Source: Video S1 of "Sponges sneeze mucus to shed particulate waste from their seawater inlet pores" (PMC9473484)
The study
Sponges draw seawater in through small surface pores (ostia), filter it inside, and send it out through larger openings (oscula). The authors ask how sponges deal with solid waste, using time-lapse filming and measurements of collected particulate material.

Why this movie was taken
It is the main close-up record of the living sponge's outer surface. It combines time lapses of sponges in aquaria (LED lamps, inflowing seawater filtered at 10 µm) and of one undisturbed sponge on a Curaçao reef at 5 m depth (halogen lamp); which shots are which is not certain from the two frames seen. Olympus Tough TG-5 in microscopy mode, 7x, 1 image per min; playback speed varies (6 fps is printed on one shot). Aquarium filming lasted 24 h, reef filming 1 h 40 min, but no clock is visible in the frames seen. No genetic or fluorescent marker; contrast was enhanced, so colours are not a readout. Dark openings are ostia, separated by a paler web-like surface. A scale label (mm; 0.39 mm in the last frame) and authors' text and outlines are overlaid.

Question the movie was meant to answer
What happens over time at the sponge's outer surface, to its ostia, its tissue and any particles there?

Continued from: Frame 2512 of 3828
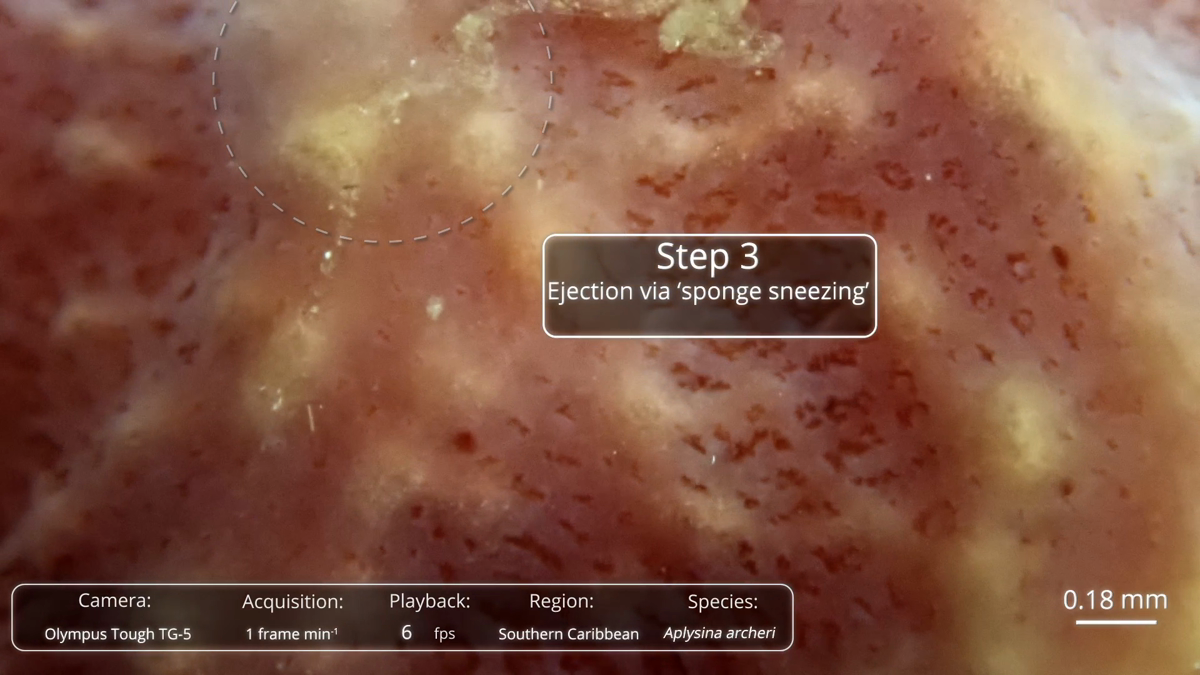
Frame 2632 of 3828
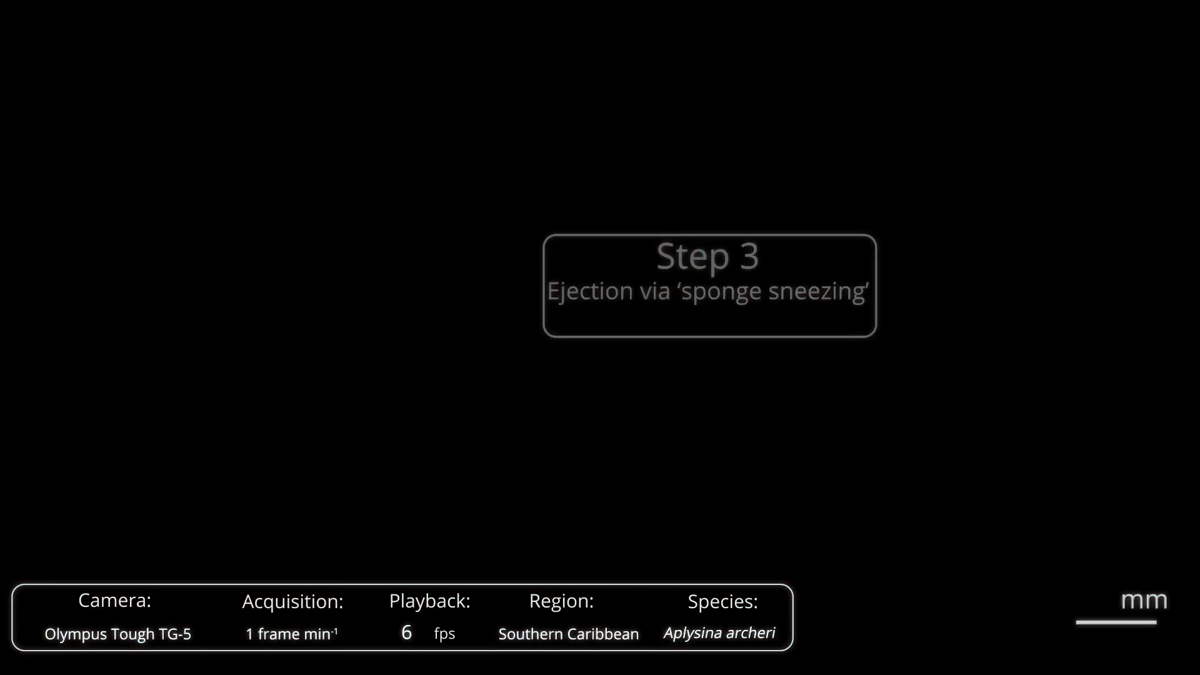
The sponge holds its waste through the tightest closure, loses it almost at once, and then begins reopening its intake sieve. The large upper clump swings out of view, back in and out again; the earlier, wider run of this same event shows it still tied to the junction by its strand, so moving water probably tugs at it without yet removing it. The string and the lone grain stall for about nine minutes, then creep roughly 0.1 mm toward the junction at about half their earlier pace or less. Within the next one or two images, string, lone grain and junction clump all vanish together, just as the first pores begin to widen.

This is the strongest evidence so far for ejection. At that pace none of the material could have crept out of view in a minute or two, so it probably detached as connected mucus sheets, although no image catches lift-off. Narrowed pores would limit re-entry, and surface deformation may break mucus adhesion.

The ostia then widen across the field, the pale mounds soften and the meshwork returns, with a few dark canal openings visible again. Pinacocytes are probably relaxing and re-spreading. Reopening has taken at least fifteen minutes and is still incomplete, with many ostia smaller than before closure. The final blackout only ends the shot.

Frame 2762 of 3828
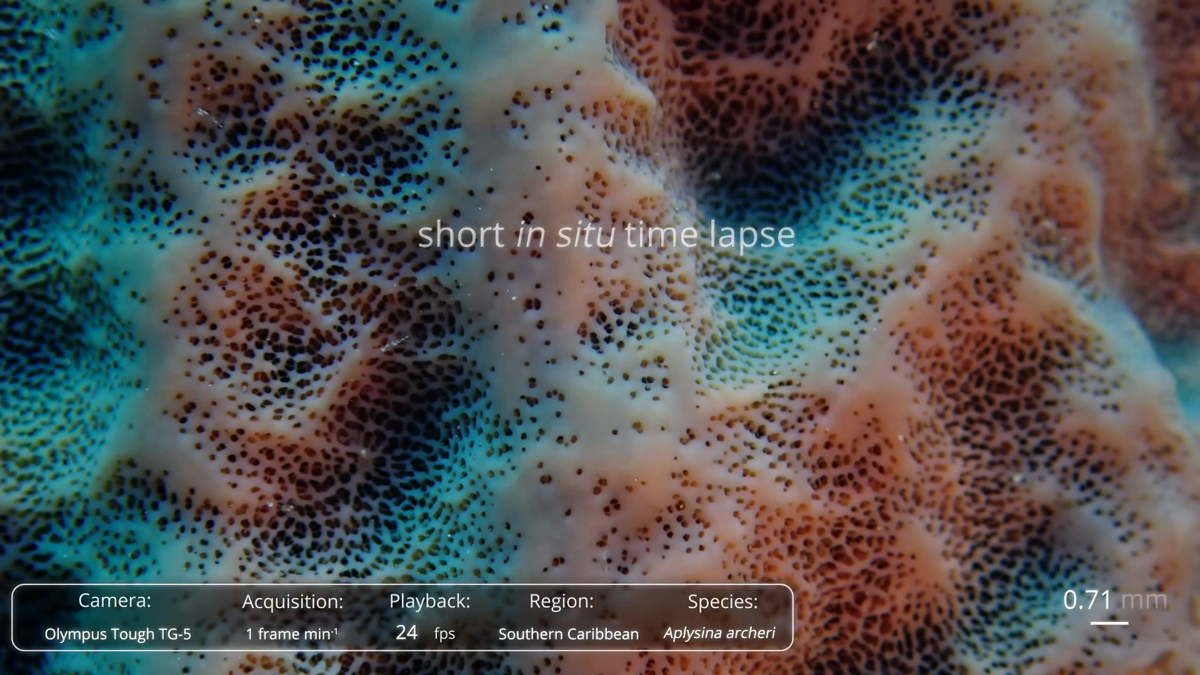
The reef sponge shows the same intake-ready skin under natural conditions, so the movie now asks whether cleaning also happens outside the aquarium. This is a different, labelled *in situ* shot, not a continuation of the sneeze, and the open ostia here say nothing more about that recovery.

The wider view shows how the sieve is organised. Ostia crowd the hollows and flanks, while the smooth raised tissue between them carries few, scattered pores. The earlier pore-poor lanes may therefore belong to a network of ridges across the body, but no particle has yet been seen using it here.

A few bright specks and thread-like fragments lie on the surface, mostly as isolated pieces rather than large clumps. That could mean recent clearing, low loading or removal by the current. With one image, neither pumping nor transport can be judged. Playback is now four times faster, so quicker apparent motion would not by itself mean faster mucus.

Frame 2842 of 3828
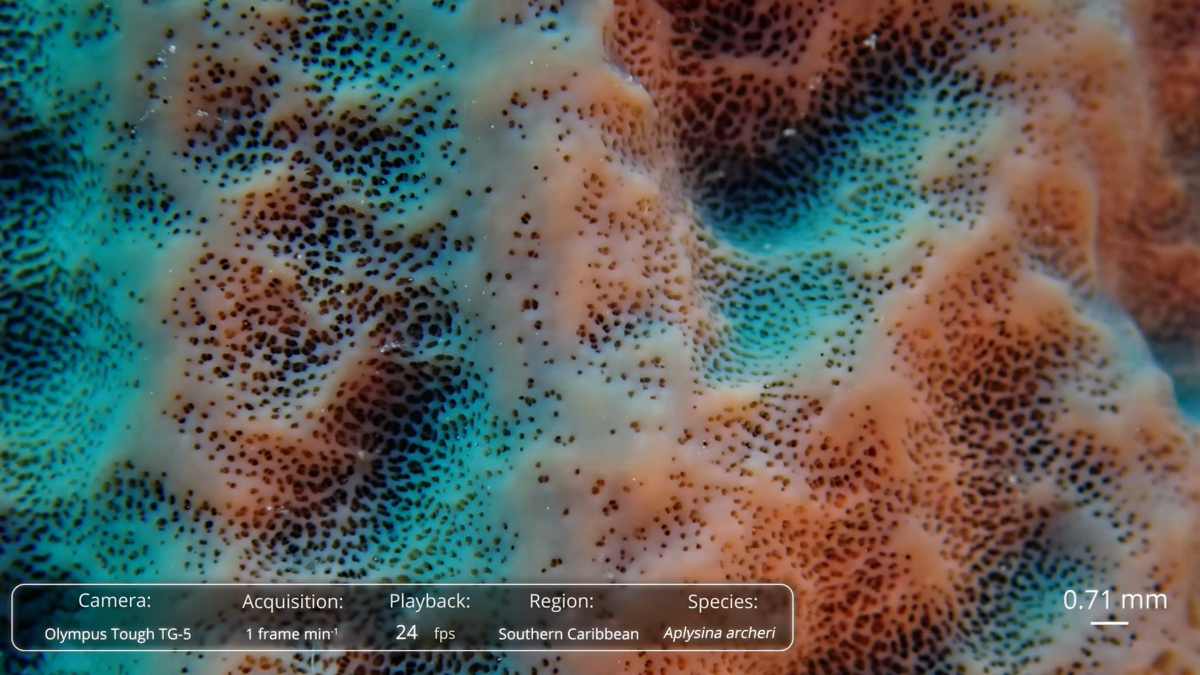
The reef sponge runs a full sneeze cycle, so contraction and clearing are not just a response to aquarium conditions. While its ostia are still open, bright grains gather on the pore-poor saddle between two crowded pore fields, forming a cluster within a few tenths of a millimetre. This repeats, in the wild, the collecting pattern seen earlier.

The skin then contracts: ostia shrink to points or disappear across much of the field, and the tissue rises into sharp crests, probably as actomyosin tension draws pinacocytes over the spongin fibres. At this stage the cluster has loosened into scattered specks, and most are gone once the pores begin to widen. Detachment with the contraction is likely, though lift-off is again uncaught and reef current probably helps carry debris away. Some pieces stay stuck, so clearing is incomplete.

Reopening is slower than closure. The run lasts about a hundred movie frames, matching a 100-minute recording shown at one image per frame. Closure then takes about ten minutes, and recovery is still unfinished after about forty; many ostia still look smaller than at the start.

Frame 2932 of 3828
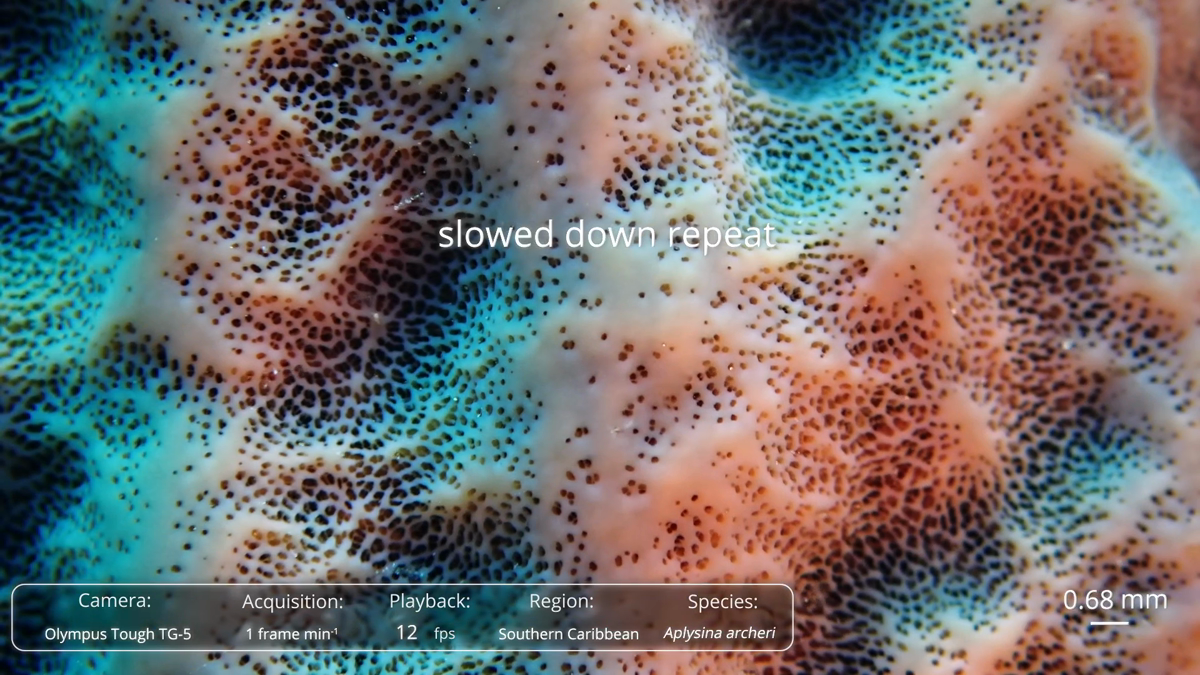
The reef sponge has not recovered further here. The authors restart the same recording at half speed (labelled as a repeat), so its wide ostia are the state before the sneeze, and the jump in pore size is not a reopening event.

The restart does allow a before-and-after comparison. In the sheltered hollow and on the neighbouring raised tissue, the same pore fields are clearly wider now than at the end of the first run, by more than the small change in magnification explains. This supports incomplete recovery: the pinacocytes probably still held some tension, so intake was likely still reduced, although flow is not measured.

A thread-like fragment and a bright speck beside the dark hollow appear to sit at matching anatomical spots before and after. If they are the same pieces, contraction alone did not free them, perhaps because they were snagged or outside the moving mucus. The sneeze therefore seems to shed loosely bound waste selectively.

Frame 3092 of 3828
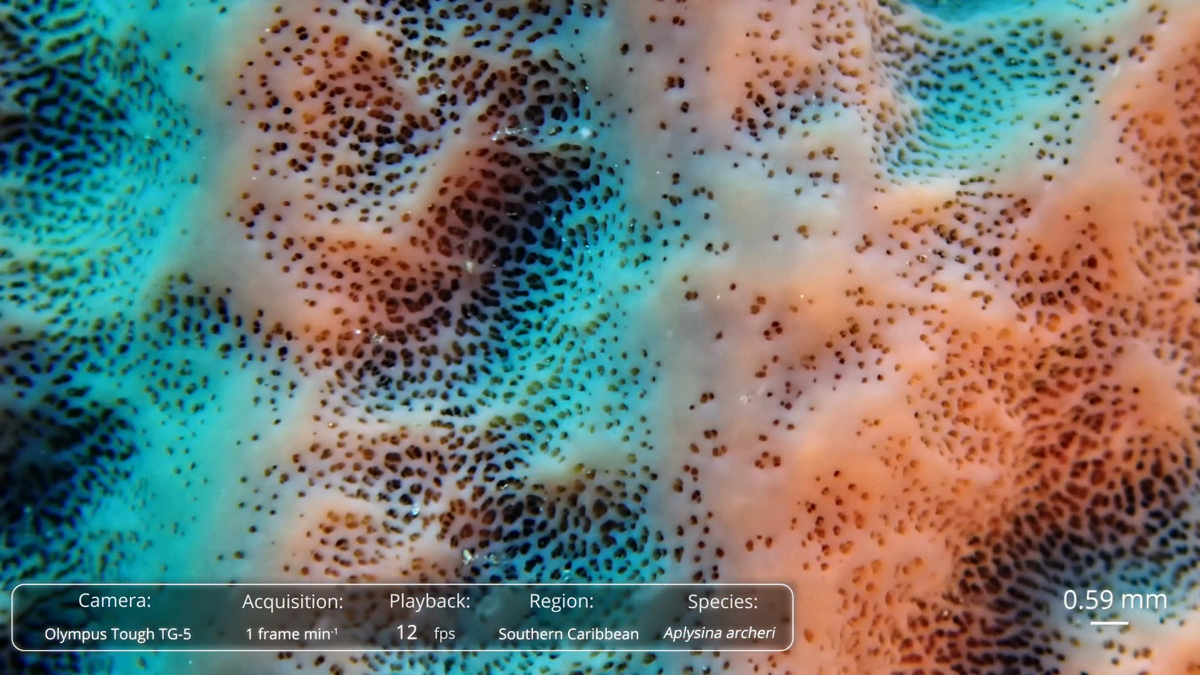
The sponge loads its surface with waste before it contracts, then loses most of it while its sieve is tightest. At half speed the order is clear. Specks multiply while the ostia are wide open, peak over ridges and pore fields as the ostia narrow, and are mostly gone at maximal closure, before reopening. Clearing thus comes earlier than the first run let me say. Most material goes within about four minutes, far faster than the build-up of roughly forty. As the rest disappears, a beaded string is left swung across a ridge crest, as if peeling away. The contracting pinacocytes probably loosen the mucus, and current carries it off.

Contraction is uneven. Ostia on the raised flank have shrunk while those in the neighbouring hollow are still open, consistent with a spreading signal or local differences in tension.

The thread and speck beside the dark hollow stay put throughout, so the sneeze does spare firmly held pieces. Ostia then widen incompletely, and a few new specks on the lower pore field suggest loading may be resuming.

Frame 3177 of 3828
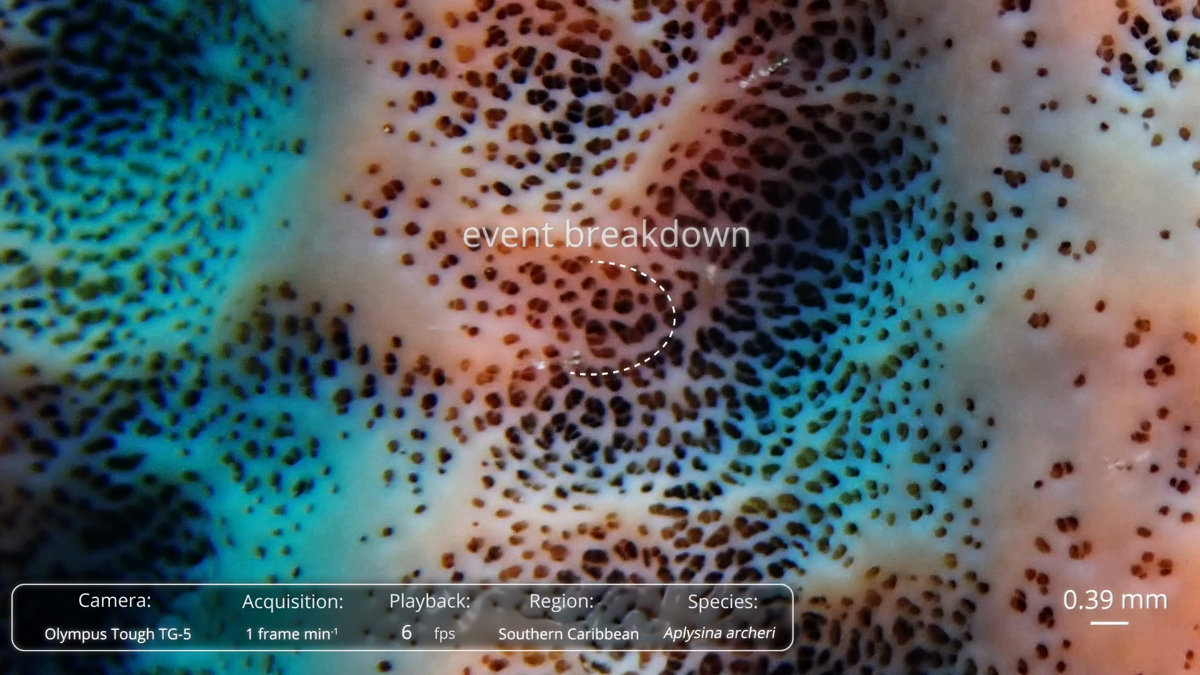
The reef sponge begins loading its surface again before its sieve has fully recovered. In the last part of the repeat, fine bright specks become more numerous over the crowded pore fields and along the edge of the pore-poor saddle, while the ostia widen little, if at all. This strengthens the earlier hint of renewed loading. With pores opening again, inflow probably resumes and waste release with it, but specks settling from the reef water would look the same.

The blackout is an edit. The magnified, slower "event breakdown" appears to return to the pre-sneeze state: the ostia are wider than the magnification alone explains, so the sponge did not recover suddenly.

The thread, the speck beside the dark hollow, a small pale cluster below it and a piece on the far flank all have close anatomical matches at the end of the repeat. Probably several firmly held pieces survive the contraction. The authors are starting to outline a group of open ostia, but no grain is yet seen leaving them.

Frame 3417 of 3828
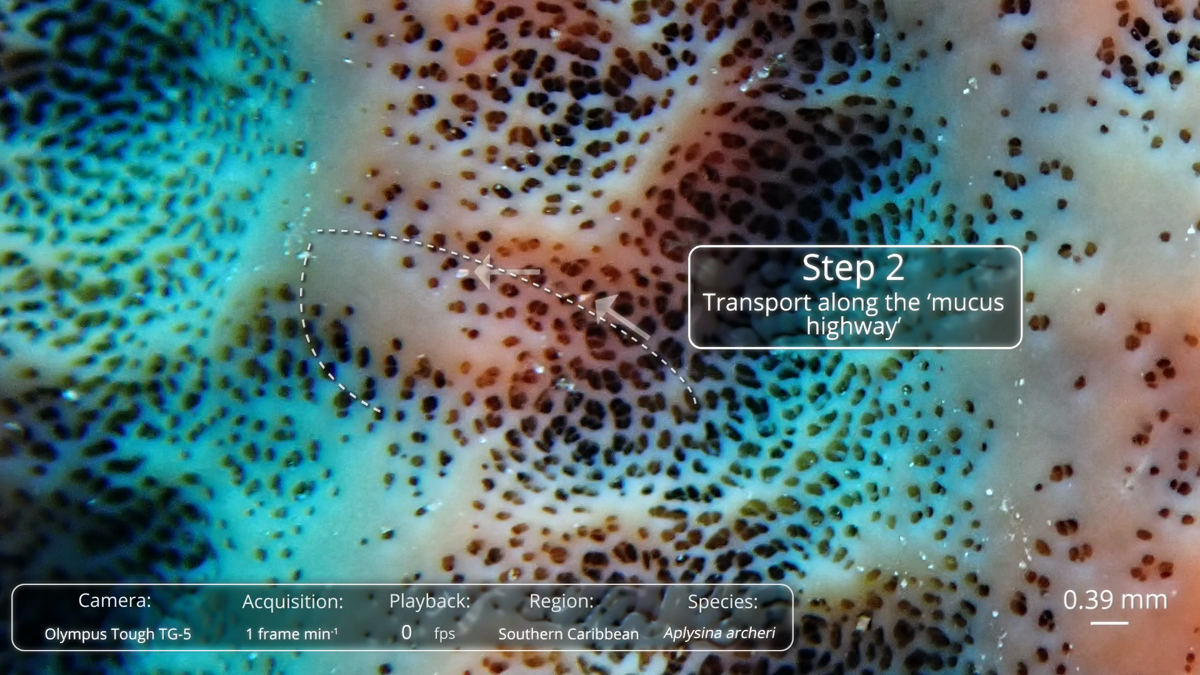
The reef sponge moves into its loading phase: surface waste builds up while its intake sieve stays wide open. Over about 28 minutes of unpaused recording, bright specks along the lanes become clearly more numerous, with no clear change in the ostia. Release and transport therefore need neither closed pores nor visible contraction; only the later sneeze does.

The new specks are not evenly spread. Many string along the borders of the smooth, pore-poor ridges on both sides of the central field, supporting the idea that these ridges form a body-wide network of collecting lanes, as in the aquarium close-up. Even settling from reef water would hardly make such lines, though current could pile up grains there.

Two grains appear over dark ostia inside the authors' outline, where neither lay one or two images before. The first creeps about 1.3 mm toward the saddle, near 0.1 mm per minute, past many open pores; the second rests at its ostium for a few minutes, then follows for about 0.7 mm. This fits release from the ostia, though a grain landing on a pore could look the same at first. Their pace is more than twice that in the aquarium, so this sponge's mucus may move faster or current may help. The thread above the dark hollow stays put, so nearby transport does not carry it off.

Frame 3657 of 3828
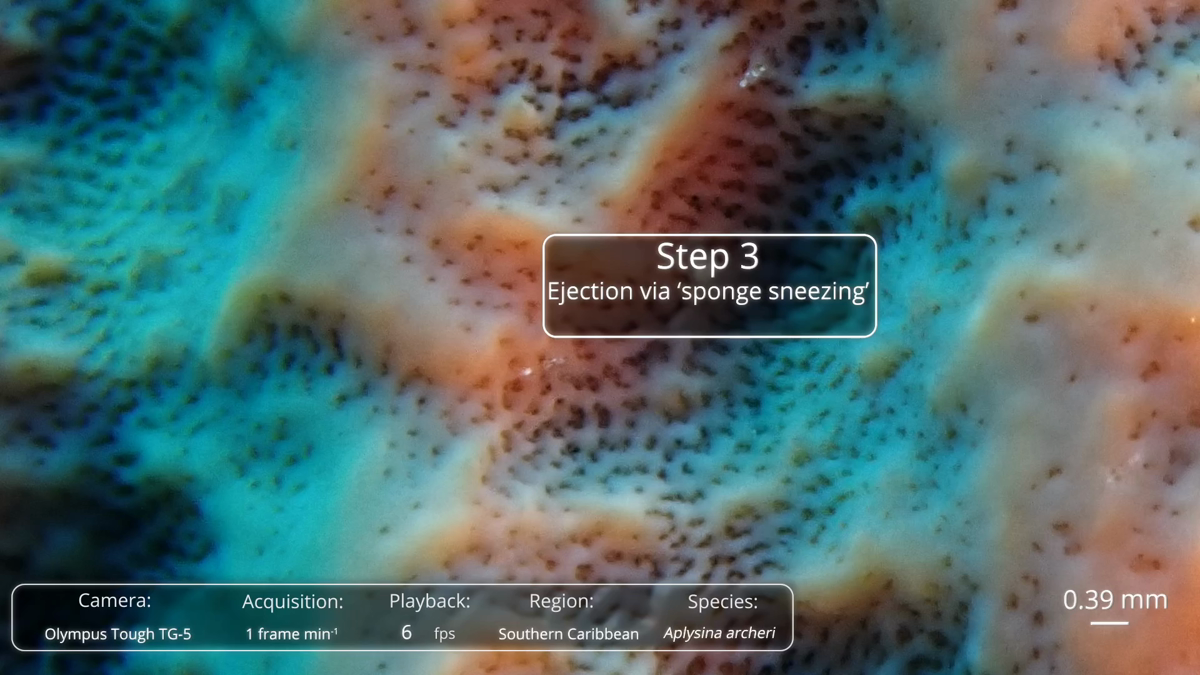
The sponge contracts with its waste already gathered on the collecting lanes, then sheds most of it while its pores are tightest. The ostia go from wide open to points or slits in roughly seven minutes as the skin rises into sharp crests, probably because pinacocytes shorten by actomyosin. Grains and beaded strings are by then conspicuous along the saddle edge and the far ridge, more than before closure, so the two lanes keep filling as the pores shut.

During tight closure, the far string breaks into scattered pieces but remains on the surface. Then nearly everything goes within about three minutes, before the ostia clearly widen. In the image where the saddle has emptied, loose pieces lie over the neighbouring pore field, more than a millimetre from their lane. Earlier surface transport covered only about 0.1 mm per minute, so the sheet had evidently come free and was probably being swept away by reef current; the moment of lift-off still falls between images. Deformation may break mucus adhesion.

Only afterwards do the pores begin to relax. The thread above the hollow stays sharp, so blur does not explain the loss. It, a cluster below and a far-flank piece survive another run of the same event.

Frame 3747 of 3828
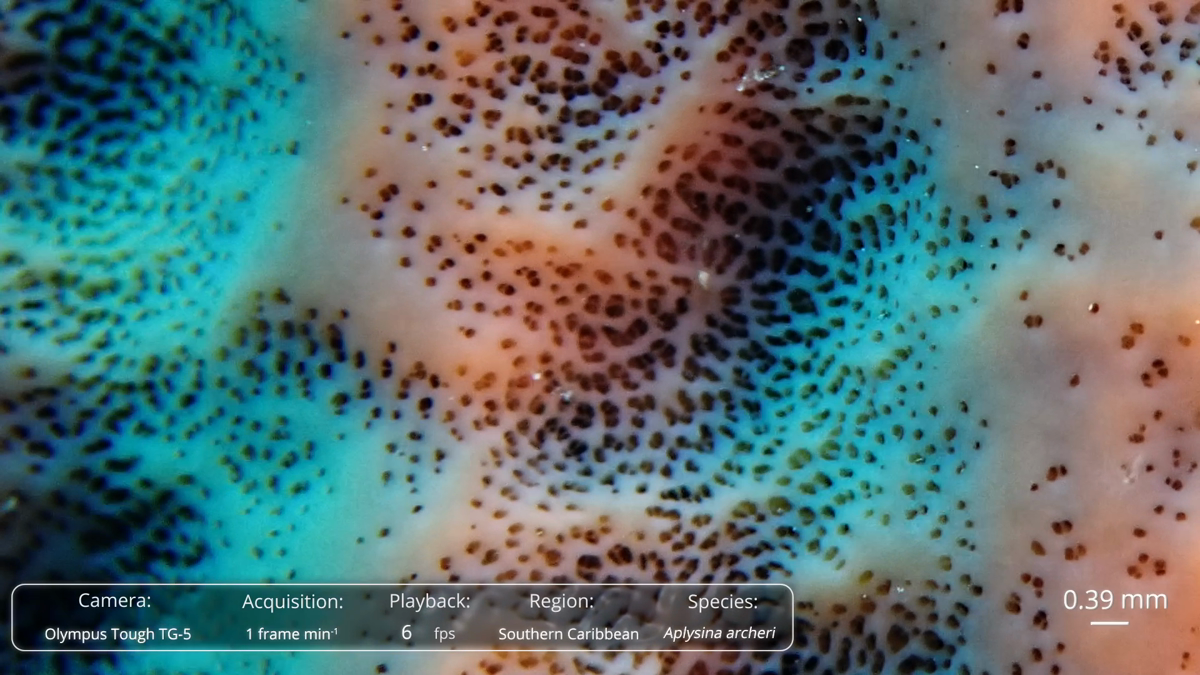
The reef sponge relaxes its skin and reopens its intake sieve, returning toward its pre-sneeze state. Over about 22 minutes, the ostia widen from slits to rounded holes and regain roughly 70 to 80 per cent of their earlier open area. The sharp crests and pale mounds flatten, and the dark hollow becomes crowded with open pores again. Much of the gain comes in the first two thirds, then slows. Pinacocytes are probably losing actomyosin tension and re-spreading, which would lower resistance to inflow, though pumping is not measured. Pores in the hollow are already wider than those on its outer slope, which stay smaller, so relaxation may be uneven or these ostia simply differ in size.

The surface stays mostly clean through reopening, so the sneeze really unloaded it. The thread, the cluster below the hollow and the far-flank piece remain, although the cluster changes shape. A few fine specks appear late over the reopened pore fields, and at the very end a bright grain sits in the mouth of an isolated far-flank ostium that was empty a minute or two before. Loading is probably restarting, but settling from reef water could still look the same.

